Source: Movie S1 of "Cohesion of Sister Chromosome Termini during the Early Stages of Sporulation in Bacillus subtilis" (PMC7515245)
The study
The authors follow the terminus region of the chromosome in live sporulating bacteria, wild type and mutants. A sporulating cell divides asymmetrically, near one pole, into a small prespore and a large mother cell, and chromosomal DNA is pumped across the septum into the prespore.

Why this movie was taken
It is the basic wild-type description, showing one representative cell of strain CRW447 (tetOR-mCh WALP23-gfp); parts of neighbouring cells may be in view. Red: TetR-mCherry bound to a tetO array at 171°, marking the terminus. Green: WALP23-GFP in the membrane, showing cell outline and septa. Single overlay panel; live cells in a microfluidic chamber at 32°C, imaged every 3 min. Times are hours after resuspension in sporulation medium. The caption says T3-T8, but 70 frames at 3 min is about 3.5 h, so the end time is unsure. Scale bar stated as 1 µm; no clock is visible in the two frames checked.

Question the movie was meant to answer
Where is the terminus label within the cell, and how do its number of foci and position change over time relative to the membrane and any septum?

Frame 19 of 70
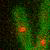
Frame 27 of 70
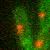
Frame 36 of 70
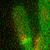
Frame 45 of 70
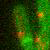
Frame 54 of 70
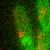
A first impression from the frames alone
The terminus focus dissolves into a mother-cell haze, suggesting TetR is stripped during transfer. Seen: a focus at the septum (36) is followed by no clear focus and label spread along the mother cell up to the septum (38), while the septal band stays visible. The notes estimate about twice the earlier haze with total label nearly unchanged. Known: SpoIIIE strips proteins from DNA. Inference: the array crossed and its TetR-mCherry was left in the mother cell, which would time the end of translocation at about 30 minutes after the septal membrane first brightened.

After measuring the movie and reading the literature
DNA-tail label fades into haze, then returns
In one sporulating cell, the fluorescent spot marking the last part of the chromosome reached the new wall, was undetectable for three frames (about nine minutes) while its light spread through the mother cell with no measurable loss, and then a weaker spot came back.

Two tests that would decide this could not be run: imaging through the depth of the cell at short intervals, and many cells aligned to the moment of loss. What follows rests on one cell.

When a sporulating Bacillus cell divides, the SpoIIIE pump moves the rest of one chromosome into the small prespore. Its last part carries about 240 sites bound by red TetR. The first reader saw the red spot reach the septum and dissolve, and suggested that the pump had wiped TetR off.

The observation holds. The spot is at the septal face in frame 36, undetected in 37-39 and back in 40. Its flux falls from about 6000 to 1500, haze rises from 18 to 30, and total stays near 17,000 within 8%. Label gains most at the far pole. Green edges and the neighbour's spots stay in their usual range, though fine texture drops by 10-20% at frames 36-37, so a focus change is disfavoured, not excluded. 'Twice' is right only distally.

The interpretation is partly supported. Full conversion of spot to haze occurs in 2 of 6 events: here, and at the second pole of the spoIIGA cell (focus 2973 to 252, haze 27.8 to 40.6, total steady). A lasting haze rise at near-constant total is seen in 3 of 5 first arrivals, but in S4 and S5 it starts before clear septal contact; S2 is within noise, and in S6 total red rises too. One usable pump-dead cell shows no rise; a second, badly placed region gave 1.37. The delay of about 30 min matches the authors' 29.2 min.

Stripping one array should leave the mother cell's copy bright. It was not, for three frames. A spot of 3000 or more would have been seen, one below 2000 would not. The gap occurs in 1 of 5 first arrivals and, by eye, in none of nine supplementary kymograms. That both joined termini were stripped or hidden is possible, about 0.2; a dim, out-of-plane second spot is likelier.

The paper presumes stripping and says one focus remained. Its Fig 1B shows the break and dim filled row for this cell without comment. New here are the measured haze and the gap, in one cell. That SpoIIIE did it, which array lost label, and that transfer ended then are untested; prespore-made foci appear only 53 min after arrival.

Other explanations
(1) One array stripped as usual, the mother cell's focus dim, moving or out of plane in 37-39 (about 50%; this is a version of stripping without the extra step). FOR: gap in 1 of 5 first arrivals; one plane, 3 min apart; missing flux (about 2400) only just above the hiding limit (about 2000); a broad blurred spot plus haze fits slightly better than even haze alone (MSE 257 v 272). AGAINST: label rises at the far pole and falls again when the focus returns; the fit needs the widest sigma tested (10 px) centred mid mother cell; green edges do not blur. Neither model reaches the noise floor (73), so the fit does not decide.
(2) Field focus drift (about 8%). FOR: fine texture falls 10-20% at 36-37 in both channels; drift does occur at S2 frame 60. AGAINST: texture stays low after the focus returns; green edge and neighbour spots within range.
(3) Bleaching or label loss (about 1%): total constant, focus returns.
(4) TetR displaced by late replication (about 3%): two foci seen earlier, DnaN focus ends about 109 min before septation.
(5) Array opened out without losing TetR (about 8%): hard to square with a flat profile to the far pole.
Shares overlap with the main explanation and do not sum to one.

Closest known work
Nearest paper opened: PMC7515245 (the source). Same: this cell, and the idea that TetR is stripped during transfer, stated as a presumption from missing prespore foci. Left as new: measurement of the label as haze with near-constant total, and a three-frame gap with recovery, in one cell.
PMC4423119 (opened at passages): SpoIIIE sub-complexes on both sides of the septum, mother-cell side needed for pumping. No measurement of released TetR in those passages.
The source's ref. 36, on stripping of proteins such as GFP: not found in the open collection, known only through the source; it could already contain more.
PMC5345879 (abstract opening only, not opened): FtsK pumping in E. coli; stripped label not mentioned there.
Five searches found no report of transient loss of the sister's label; only titles and abstracts are searched.

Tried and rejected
Drift, duplicates, saturation: none that matter. Bleaching: total constant. Field defocus: edge and neighbour controls against it, fine-texture drop for it; disfavoured, not excluded. Blurred spot versus haze: indecisive. Injection: rules out a hidden focus of 3000 or more, not one below about 2000. First S2 region was misplaced; redone in a check, where neighbouring spots still enter the strip. Left spoIIIE36 region lies partly off the cell (ratio 1.37): reported, not relied on. Regions were drawn by hand, one per movie.

